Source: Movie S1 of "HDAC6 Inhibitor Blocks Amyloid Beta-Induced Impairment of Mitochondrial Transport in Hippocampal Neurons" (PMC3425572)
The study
The authors grow primary hippocampal neurons from embryonic day 18 rats in microfluidic chambers, where cell bodies sit in one compartment and axons grow through narrow microgrooves (900 µm long, 8 µm wide) into another. They test how amyloid beta (Aβ) and Tubastatin A, an inhibitor of the tubulin deacetylase HDAC6, act on mitochondria in axons.

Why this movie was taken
It is the control neuron, without Aβ or Tubastatin A, to compare with three treated conditions filmed the same way. Neurons were transfected at 7 days in culture with pDsRed2-Mito, a red fluorescent protein targeted to mitochondria, so red marks mitochondria; nothing else is labelled. Single panel, live imaging focused on axon in a microgroove. One image about every 1 s for about 2 min; the printed clock runs from 00:00.000 to 02:03.995 (min:s). Scale bar 10 µm. Which end of the frame is nearer the cell body is not stated for the movie.

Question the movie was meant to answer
In an untreated axon, which mitochondria move, if any, in which directions, and how fast?

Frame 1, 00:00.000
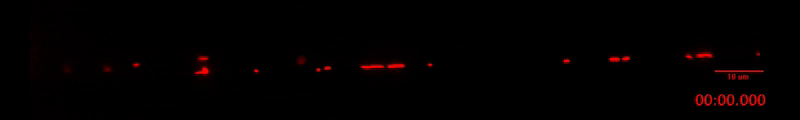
This axon must supply ATP and buffer calcium far from its cell body, and it does so with separate mitochondria spread along its length rather than one continuous network. DsRed2-Mito marks only these organelles, so the axon's membrane and microtubules are inferred from how the mitochondria line up. About 146 µm of axon is in view. Most mitochondria are compact, around 1 to 2 µm long, but two elongated ones lie nearly end to end, together spanning about 9 µm, and one stretch of about 26 µm has none. A few lie off the main line or look faint, probably out of focus or in a neighbouring labelled axon sharing the groove.

In other neurons, kinesin-1 carries mitochondria toward the axon tip and dynein carries them back along microtubules whose plus ends point distally, with Miro and TRAK/Milton adaptors linking cargo to motor. Many mitochondria stay parked for long periods, held in part by anchors such as syntaphilin, which in a reconstituted system is enough to stall either motor [PMC10011603]. HDAC6 deacetylates tubulin, and acetylation may affect how motors use the track, which is why the study inhibits it. This untreated axon sets the baseline.

A single frame cannot separate parked from travelling mitochondria. The uneven spacing is compatible with a largely stationary population, but only displacement over the next two minutes will show which move, and which way.

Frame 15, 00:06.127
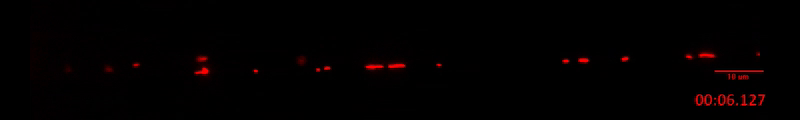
Motors are carrying a few mitochondria in both directions while most stay parked. One compact mitochondrion leaves its neighbour and runs about 6.5 µm without reversing, averaging about 1 µm/s, and is now closing on another parked organelle. Its length holds steady, so the whole organelle is being hauled. A smaller one beyond the elongated pair creeps the opposite way, about 1.8 µm at 0.3 µm/s. Axonal microtubules elsewhere are uniformly plus-end-out, so if both share this axon, kinesin probably drives one and dynein the other; which is which needs the cell body's location.

The elongated pair probably holds at least three mitochondria, correcting my earlier count: one of the two opens a gap near 3 s as its inner part slides against its partner, closes it within a second, then shortens from its outer end. Sliding overlap explains this more simply than rapid fission and refusion. The others barely move, supporting a mostly stationary population.

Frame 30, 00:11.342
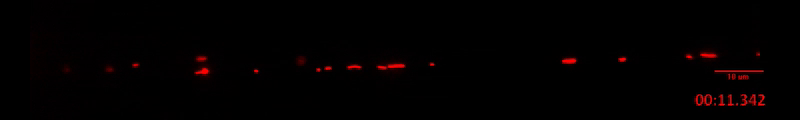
The outer member of the elongated pair comes apart, its pieces probably drawn by opposing motors. It first compacts to about 3.2 µm, then extends to about 5 µm, pinches in the middle, and by 10 s has parted. One piece, nearly 3 µm long, runs away from its old partner at about 1 µm/s; the other, about 2 µm, slides back at about 0.5 µm/s and abuts that partner. Together the pieces exceed the compacted length, favouring two overlapping mitochondria sliding free, though stretching followed by fission remains possible.

The earlier runner brakes from about 0.8 to 0.3 µm/s and abuts or overlaps the parked mitochondrion. Steric hindrance or motor release could slow it, and a single label cannot show whether the two fuse.

The small mitochondrion beyond the pair pauses, then goes back about 2 µm before a slight rebound, so my assigning it one motor was too simple: it probably carries both kinesin and dynein. Most others still hold position.

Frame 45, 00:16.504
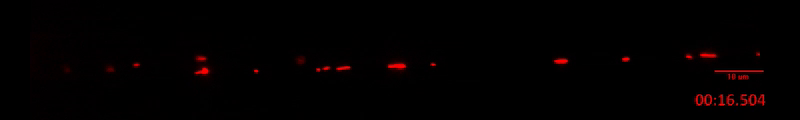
The sliding explanation gains support, because mitochondria that meet in this narrow axon seem to draw alongside each other. The short piece glides along its old partner at about 0.7 µm/s until, by about 14 s, their combined length falls from 5.7 to 3.6 µm, the partner's own length. Lying side by side explains this better than end-to-end fusion, though one label cannot exclude later fusion.

The earlier runner probably does the same. Its cluster with the parked mitochondrion compacts from about 3 to 2.2 µm, pauses, then extends on the far side, as if the runner is passing; joint movement of both remains possible.

The freed piece travels in the runner's direction at about 0.6 µm/s, so the same motor type may drive both, then halts near a small mitochondrion. That one shifts about 0.5 µm away in the last second, perhaps pushed. The neighbour the runner left creeps the opposite way at about 0.1 µm/s. The others stay parked.

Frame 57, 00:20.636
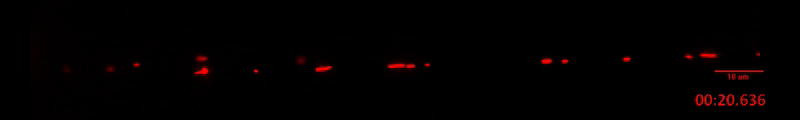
Mitochondria in this axon can pass one another without fusing for good. The short piece that drew alongside its old partner comes out at the far end, still moving the same way at about 0.9 µm/s and slowing to a stop by 20 s. By then a notch separates about 3.6 µm of partner from about 1.8 µm beyond it, nearly their original lengths, which strongly favours sliding over lasting fusion. The small mitochondrion ahead moves about 1.2 µm toward it.

The runner's cluster separates too: one member advances about 2 µm in the runner's direction, then stops, while the other stays put. The advancing member has the runner's length, about 2.4 µm, and about its total signal, roughly twice that of the shorter mitochondrion left at the parked place. The runner has therefore almost certainly passed rather than displaced the parked organelle.

The freed piece's halt was only a pause. It resumes, accelerating from about 0.4 to 1.3 µm/s, probably as motors re-engage, and draws alongside two small mitochondria that had just closed up; the group compacts to about 3 µm. The rest stay parked.

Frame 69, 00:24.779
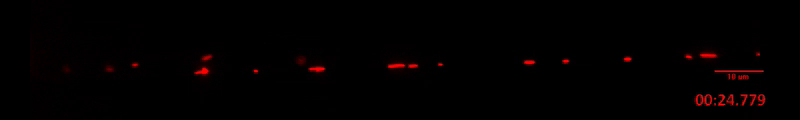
Motors re-engage on the member that left the runner's cluster. It waits about 1 s, then bursts off in the runner's direction at roughly 1.7 µm/s, slowing to about 0.9 and covering some 3.6 µm in all. Its length holds near 2 µm and the mitochondrion left behind barely shifts, so the two are separate. Its size and signal still match the original runner, so this is very probably the runner itself, and its stop was a pause.

The small mitochondrion beyond the elongated pair reverses again, retreating about 2.7 µm at up to 0.9 µm/s before slowing, which strengthens the case for opposing motors on one organelle. The short piece follows by about 0.4 µm, widening its gap from the old partner.

The freed piece's group shifts about 1.1 µm onward, then lengthens to nearly 4 µm and shortens to 3.3, probably because overlapping members slide, though one could be stretching. A faint off-line mitochondrion tilts and creeps about 1 µm the opposite way, possibly in a neighbouring axon. The others stay parked.

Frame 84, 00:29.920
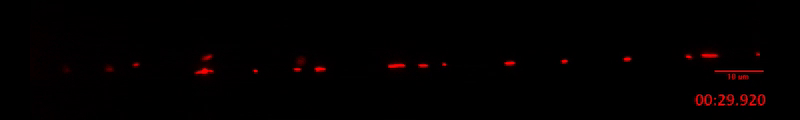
Motors continue to haul mitochondria in bursts, and meetings keep ending in separation. The runner-cluster member covers another 3.7 µm in the runner's direction at a constant length of about 2 µm, going from about 1.4 to 0.6 µm/s, slipping back 0.2 µm near 29 s, then resuming.

The freed piece's group parts within a second: a member about 1.5 µm long emerges at the leading end, waits about 2 s, then leaves at about 1.1 µm/s. The roughly 2 µm remainder hardly moves. The departing member has only about half the freed piece's length and signal, so it is not that piece whole. It matches the larger of the two small mitochondria found there, so the freed piece has probably stopped and a resident has moved on; fission of the freed piece remains possible.

Traffic the other way also picks up. The short piece advances about 2 µm, accelerating to 0.8 µm/s. The small mitochondrion ahead retreats about 1.5 µm, then reverses by 0.8 µm, so the two are now closing.

A previously quiet cluster extends about 1 µm from one end while the other holds, probably as an overlapped member slides out. Most others stay parked.

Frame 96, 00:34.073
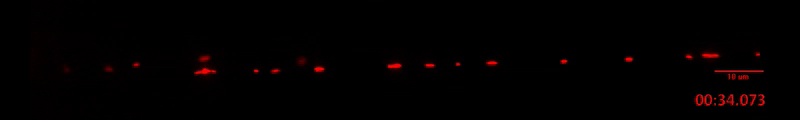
Motors now carry two mitochondria fast in the runner's direction while a third comes the other way, so traffic is converging in this axon. The member that emerged from the freed piece's group pauses for about 2 s, wavering by only 0.2 to 0.4 µm, then bursts forward about 4 µm at roughly 2 µm/s, the fastest movement so far, toward a small parked mitochondrion. The remainder stays put. The abrupt switch suggests motors re-engaging or an anchor or opposing motor letting go.

The runner-cluster member speeds up steadily from about 0.5 to 1.3 µm/s, covering 3.7 µm without changing length. The small mitochondrion facing it reverses again and runs nearly 3 µm toward it, halving their separation to about 7 µm. The short piece follows more slowly, by about 1.4 µm, so that pair is no longer closing.

The elongated partner shortens by nearly 1 µm, entirely from the end facing the short piece. An overlapped mitochondrion drawing in, or simple contraction, could explain this. Most others stay parked.

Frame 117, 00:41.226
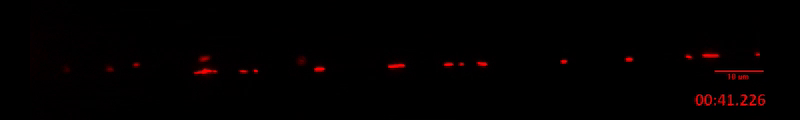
Mitochondria in this axon do pass parked ones, and this is the clearest case yet. The member from the freed piece's group slows beside the small parked mitochondrion, wavers for about 2 s, draws alongside by 39 s, then comes out beyond it at about 1.6 µm/s. The two differ in size, and the smaller stays in its original place, which argues against displacement or lasting fusion here.

The two facing mitochondria do not touch in this interval. The runner-cluster member backs up about 1.2 µm before resuming. The small one advances about 3.4 µm at 1.1 µm/s, then reverses, and both travel the runner's way about 4 µm apart. Visible contact did not turn them; a shared local signal or track is possible, as is coincidence. The short piece keeps coming at about 0.5 µm/s, so it and the small one close again.

The elongated partner regains about 0.7 µm within a second, so its shortening was reversible. Most others stay parked.

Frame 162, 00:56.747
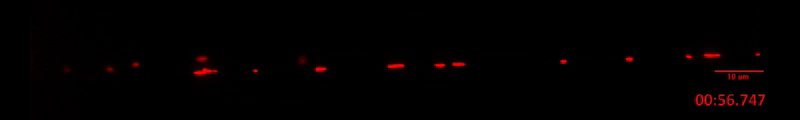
Mitochondria travelling in opposite directions meet and get past one another. The small mitochondrion touches the short piece near 42 s, then turns back toward the runner-cluster member, which creeps the runner's way at about 0.4 µm/s. By 46 s the small one has disappeared into overlap with it. Their signals look slightly offset, as expected of organelles side by side. Near 51 s the member pulls away at well over 1 µm/s, leaving the small one clear on its far side at nearly its former size, which favours passage over lasting fusion.

The member draws alongside the nearly stationary short piece by about 52.5 s, slides along it, and emerges beyond by 56 s with both near their original sizes. The small one holds for about a second, reverses, runs about 2 µm the runner's way by 56 s and joins the short piece, whose signal lengthens to about 2.7 µm. Contact may have turned it at 42 s, but it makes this second reversal in open axon.

The member from the freed piece's group hesitates, runs nearly 4 µm, then enters the previously quiet cluster. A brighter zone shifts along that cluster, suggesting gliding, though nothing has emerged. Most others stay parked.

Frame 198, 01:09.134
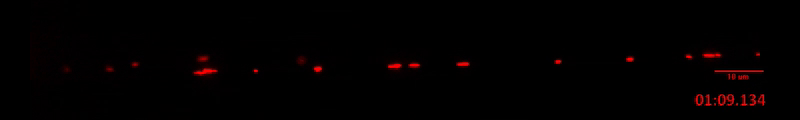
The runner-cluster member is hauled onward in bursts, and its clean separation from the short piece shows that the two did not fuse for good. It travels about 5 µm the runner's way at a constant length near 2 µm: slowly at first, then about 1.1 µm/s, then a halt of roughly 4 s, then about 0.9 µm/s to within 2 µm of the elongated partner. Nothing visible blocks it during the halt, so tethering or an absence of net motor force is likelier than collision.

A tiny mitochondrion pokes out beyond the short piece at 59 s, then merges back, as expected if the small one remains a separate organelle beside it. The group later extends on the runner side, shortens, then drifts about 1.3 µm the opposite way, probably as the two slide.

The mitochondrion left at the runner's meeting site jumps about 1.6 µm the runner's way near 65 s and slips partly back, so "parked" is not permanent. The freed piece's remainder and the elongated partner each shorten by about 0.6 µm. Nothing emerges from the previously quiet cluster, so its visitor may have docked.

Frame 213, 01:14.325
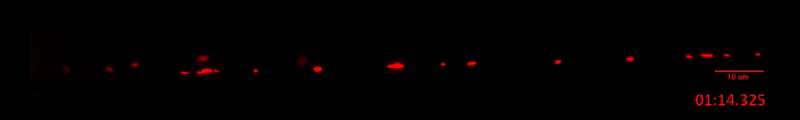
Motors restart several mitochondria at once, and the overlapping groups sort themselves out again. The member that left the previously quiet cluster at about 1.9 µm/s, still the runner's way, corrects my guess that its visitor had docked for good. It emerges within about 2 s, is 1.8 µm long and carries about the visitor's signal, so it is probably the visitor, but a similar displaced resident could look the same.

The small mitochondrion separates from the short piece and covers about 2.3 µm the runner's way with a 1 s pause, again at its old size. The short piece drifts about 1 µm the other way, which fits opposite net pulls.

The runner-cluster member speeds up from rest to about 1.4 µm/s and slides alongside the elongated partner, which has regained its 0.6 µm. Their joint length is about 3.2 µm, roughly the partner's alone, and the signal is broader, as expected from overlap, though fusion isn't excluded.

Farther back along the runner's route, a small mitochondrion leaves a cluster the opposite way at about 0.4 µm/s. Most others stay parked.

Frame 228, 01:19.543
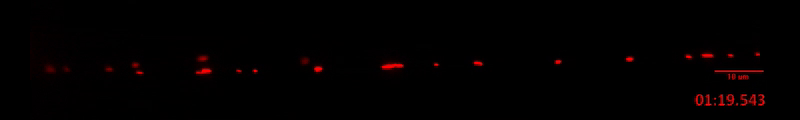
The previously quiet cluster now releases mitochondria both ways, so opposite net motor forces act on organelles leaving one site. The member already going the runner's way covers about 9 µm, holding near 2 µm/s for 4 s, the longest fast run so far, then brakes to about 0.8 µm/s beside a faint mitochondrion. Meanwhile a tiny one leaves the other way, peaking near 1.3 µm/s before slowing.

The small mitochondrion freed from the short piece advances about 3.3 µm the runner's way, then reverses by about 2 µm while still over 4 µm short of the elongated partner. Contact is therefore not required for reversal; motor balance on it probably flipped.

The elongated partner's group lengthens from 3.2 to 4.4 µm, mostly on the runner's side, as the thicker signal shifts that way: probably the runner-cluster member sliding past, though stretching is possible.

A faint mitochondrion enters at about 1 µm/s the opposite way, possibly in a neighbouring axon. Most others stay parked.

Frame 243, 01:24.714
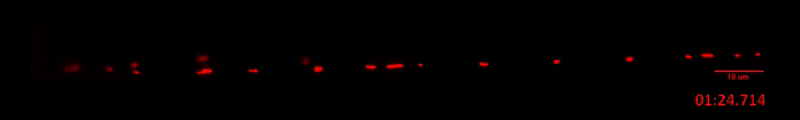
The elongated partner and the runner-cluster member come apart as two distinct organelles, so their overlap was passage or exchange rather than lasting fusion. By about 21.6 s into this minute a roughly 2 µm mitochondrion lies clear on the runner's side of a 3.4 µm one, both near their original lengths. It pulls away at 0.4 to 0.9 µm/s while the longer one barely moves, favouring the sliding explanation over stretching.

The small mitochondrion flips again and covers about 3.3 µm the runner's way, peaking near 1.5 µm/s. The short piece drifts about 1.1 µm the other way, consistent with independent motor balances.

The tiny mitochondrion from the previously quiet cluster pauses, moves on, and merges with a small parked one, then two peaks reappear, so they are touching, not demonstrably fused. The fast runner mostly halts, shifting about 0.6 µm only at the end. The faint entrant continues at about 0.9 µm/s and appears to pass another faint one. Most others stay parked.

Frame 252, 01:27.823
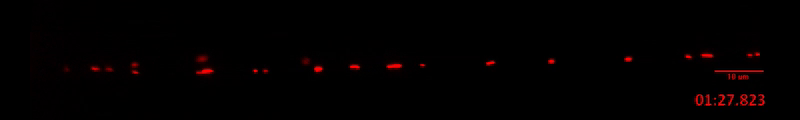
Motors keep hauling single mitochondria in both directions, and two more overlaps resolve. The runner-cluster member travels about 3.3 µm the runner's way at roughly 1.1 µm/s without changing its 2 µm length, dipping briefly to about 0.7 µm/s. The elongated partner stays put, so the two are fully independent.

The tiny mitochondrion first merges with the small parked one, then by 27.8 s two spots lie about 2 µm apart, one beyond the parked position. Passage is likelier than lasting fusion, though an exchange of places looks the same. The faint entrant probably left the other faint mitochondrion behind and runs about 4 µm at 1.3 µm/s. It sharpens as it joins the main line, which weakens my neighbouring-axon guess.

The small mitochondrion from the cluster farther back also goes the opposite way, at about 0.8 µm/s, nearly reaching another. The short piece drifts that way while the next mitochondrion behind it starts about 1 µm the runner's way, so they converge. Most others stay parked.

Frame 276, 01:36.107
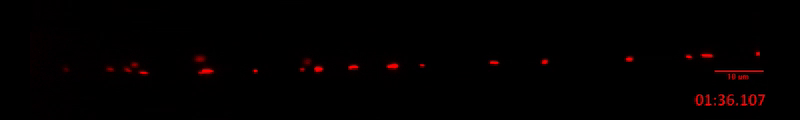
Motor-driven traffic continues both ways, and overlaps still usually resolve. The entrant runs at about 1.3 µm/s, merges with a resting mitochondrion, and two spots separate again by 01:32, one at the old position, so passage is likelier than fusion. It then meets the fast runner. By 01:36 a bright mitochondrion about 1.8 µm long lies 3 µm away from a fainter one. The bright one, heading the entrant's way, carries close to the entrant's total signal, which was clearly greater than the fast runner's, so the entrant has probably passed rather than turned the fast runner back.

The tiny mitochondrion leaves its parked neighbour for good, travelling about 7 µm opposite to the runner's way, peaking near 1.4 µm/s and slowing as it nears a larger parked organelle. The small mitochondrion near the elongated partner flips repeatedly, and the runner-cluster member advances 1.2 µm then returns; finely balanced or switching motors could explain both. The mitochondrion at the runner's meeting site moves another 1.5 µm the runner's way, then halts near 01:31.

The small mitochondrion from the cluster farther back joins its target and stays as one compact spot for over 6 s: overlap, docking or fusion, unless one left the view. Most others stay parked.

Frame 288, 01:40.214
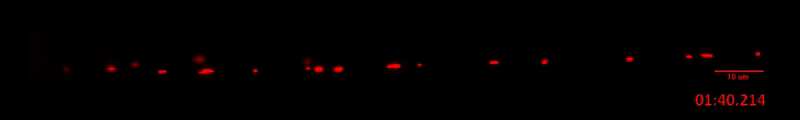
Motors drive several mitochondria apart or together at once, each under its own control. The runner-cluster member ends its back-and-forth and travels about 3 µm the runner's way, from 0.4 to about 1 µm/s and then easing to 0.7, closing on the larger parked mitochondrion. It tilts as it goes, probably following its track. On that organelle's other side, the tiny mitochondrion creeps about 1 µm and stops at its edge, so traffic converges on one parked mitochondrion.

After the entrant met the fast runner, the bright mitochondrion heads opposite to the runner's way for nearly 4 µm, slowing from about 1.6 to 0.5 µm/s before picking up slightly. The fainter one accelerates the runner's way to about 1.6 µm/s and merges with the resting mitochondrion. Both directions and signals fit passage: the bright one keeps about the entrant's total signal and the fainter one is close to the fast runner's, so reversal of both is unlikely.

The small mitochondrion near the elongated partner flips again, shifting 0.6 µm away, then 1.1 µm back. Most others stay parked.

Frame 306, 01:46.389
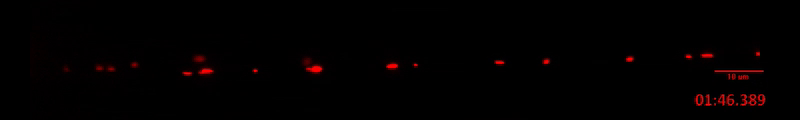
Overlaps again behave as alignment rather than lasting fusion. The fainter mitochondrion stays merged with the resting one for about 4 s, then the signal lengthens and splits into two spots 2.5 µm apart, one at the old resting place and one on the runner's side. Each is dimmer than the joint spot, as expected when overlapping organelles separate, though exchange of places remains possible.

The runner-cluster member approaches the larger parked mitochondrion at 0.7 to 1 µm/s and slips back briefly, reopening a notch. It then advances about 1 µm in the last second, and the pair shrinks from about 3.4 to 2.4 µm, near one member's length. The tiny mitochondrion on the other side merely wavers.

The bright mitochondrion accelerates opposite to the runner's way from 0.3 to 1.4 µm/s, covering 5 µm toward the previously quiet cluster, probably as motors re-engage. The short piece drifts that way too, at only 0.2 µm/s. Most others stay parked.

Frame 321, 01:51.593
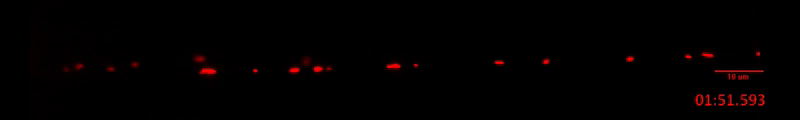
Motors pull several mitochondria out of one crowded site in opposite directions, and parked organelles again fail to block traffic. The pair formed by the runner-cluster member and the larger parked mitochondrion lengthens and splits by about 01:49. A piece about 2 µm long, the member's size, leaves the runner's way at 0.8 µm/s, slows to 0.2, then picks up to about 1. The tiny mitochondrion vanishes into the group, and by 01:51 a tiny spot lies about 2 µm beyond its other side. Two-way passage explains this best, though the departing piece could be the displaced resident.

The bright mitochondrion slows from about 1.1 to 0.7 µm/s and draws alongside the previously quiet cluster. Their joint length of about 3.3 µm barely exceeds the cluster's own, so overlap is likelier than end-to-end fusion.

The fainter mitochondrion waits about 2 s beside the resting one, then bursts about 4 µm the runner's way, peaking near 1.8 µm/s, as expected if motors re-engage. Most others stay parked.

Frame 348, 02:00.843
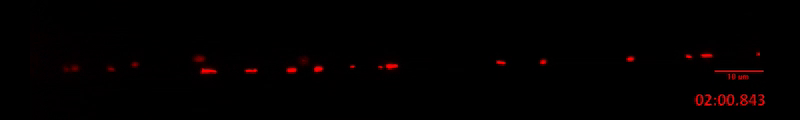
Motors carry mitochondria past parked neighbours in both directions. The previously quiet cluster extends to about 4 µm, and by 01:54.7 a member about 1.7 µm long lies clear on the side away from the runner's way. Its size, signal and heading match the bright visitor and the cluster is back near 3.3 µm, so passage is likeliest, though a displaced resident could look the same. The member creeps at 0.3 µm/s, speeds up to about 1 µm/s, and abuts the small parked mitochondrion.

The small mitochondrion near the elongated partner ends its back-and-forth with a run the runner's way at about 1 µm/s. It merges with the partner for at least 3 s without much lengthening it, and a similar small spot then appears beyond the far end, again favouring sliding.

The tiny mitochondrion runs the other way at about 1.3 µm/s, then stops in open axon about 6 µm from that emerging spot, so contact cannot explain the stop. The runner-cluster member and the fainter mitochondrion each advance under 1 µm and halt, the fainter one against another faint, parked one. Most others stay parked.

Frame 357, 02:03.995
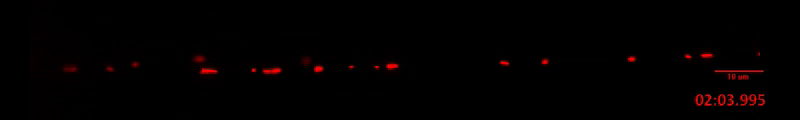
Motors now haul two mitochondria head-on toward each other, one having just passed a parked neighbour. The bright visitor draws alongside the small parked mitochondrion and within about a second emerges beyond it, travelling opposite to the runner's way at about 1.2 µm/s. The smaller organelle keeps its place and size, so passage is clear here. The runner-cluster member restarts after its halt and accelerates the runner's way to between 1.3 and 1.8 µm/s. By the last frame they form one 3.7 µm signal, close to their summed lengths, with one end still thicker: contact or slight overlap. The film ends before they can separate, so fusion remains open.

The small spot beyond the elongated partner creeps about 0.6 µm farther, supporting its passage.

This control axon's baseline is thus a mostly parked population plus a few mitochondria running both ways in bursts, up to about 2 µm/s, with pauses and reversals. Which direction is anterograde remains unknown.

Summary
In other neurons, kinesin and dynein carry mitochondria both ways along axonal microtubules, while anchors hold many in place. In this axon most mitochondria stayed parked and a minority travelled in bursts, in both directions from the first seconds. The first runner reached a parked neighbour by about 11 s, passed it by about 19 s, judging by size and signal, and advanced in bursts separated by halts at nearly constant length. By about 10 s the outer member of the elongated pair had parted into two pieces moving opposite ways. One joined two small mitochondria near 20 s and probably stopped there, because what left at 26 s had half its signal and matched one of the residents; that one reached about 2 µm/s near 34 s. The other piece drifted slowly the opposite way. A small mitochondrion reversed repeatedly. Travelling mitochondria often drew alongside others and then separated, most clearly near 39–41 s and 02:01–02:04, so sliding past is likelier than lasting fusion. Late traffic ran both ways (01:15–02:04), ending with two mitochondria meeting head-on. Motors, tracks and anchors are inferred, since only mitochondria are labelled.

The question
Partly answered. About nine mitochondria shifted by more than 2 µm while a dozen or more stayed put, though overlaps blur some identities. Active runs reach about 0.5–2 µm/s, fastest the runner's way near 34 s and 01:15–01:19; opposite runs peak near 1.6 µm/s (01:36–01:40). Pauses and reversals make net travel slower: the first runner covered about 57 µm in its first 102 s (about 0.55 µm/s), the short piece about 25 µm the opposite way (about 0.2 µm/s), while the late entrant averaged nearly 1 µm/s. Comparing 00:00 with 02:03.995 shows the parked mitochondria near their original places and the mobile ones redistributed; 00:24.779, 01:09.134 and 01:36.107 show intermediate positions. Anterograde and retrograde cannot be assigned without the cell body's location. One axon filmed for two minutes gives no population rate, and says nothing about Aβ or Tubastatin A.

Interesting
1. Mitochondria met repeatedly, then separated near their original sizes and total signals. Passing without lasting fusion would let traffic continue past parked organelles. Fairly confident about passage; brief fusion with content exchange remains possible. Photoactivating a matrix marker in one mitochondrion would show whether it passes and whether contents mix.

2. The small mitochondrion reversed several times, and the runner halted for about 4 s, without visible contact. Opposing motors could compete, or adaptors could switch between them: in a reconstituted system TRAK avoids a tug-of-war and syntaphilin anchoring stalls either motor [PMC10011603]. Local calcium could act upstream. Confident about the behaviour, unsure of the cause. Calcium imaging, syntaphilin loss, calcium-insensitive Miro, and acute kinesin or dynein inhibition would separate these.

3. Visitors repeatedly joined and left the same sites, notably the previously quiet cluster, and at the freed piece's stopping place a visitor probably stayed while a resident left. A mitochondrion at the runner's meeting site also moved on after holding still for a minute. Such sites may be exchangeable docking places, perhaps near presynapses. Moderately confident of recurrence, speculative about function; chance encounters could suffice. Longer imaging with synaptic and syntaphilin markers, compared against randomised positions, would test this.

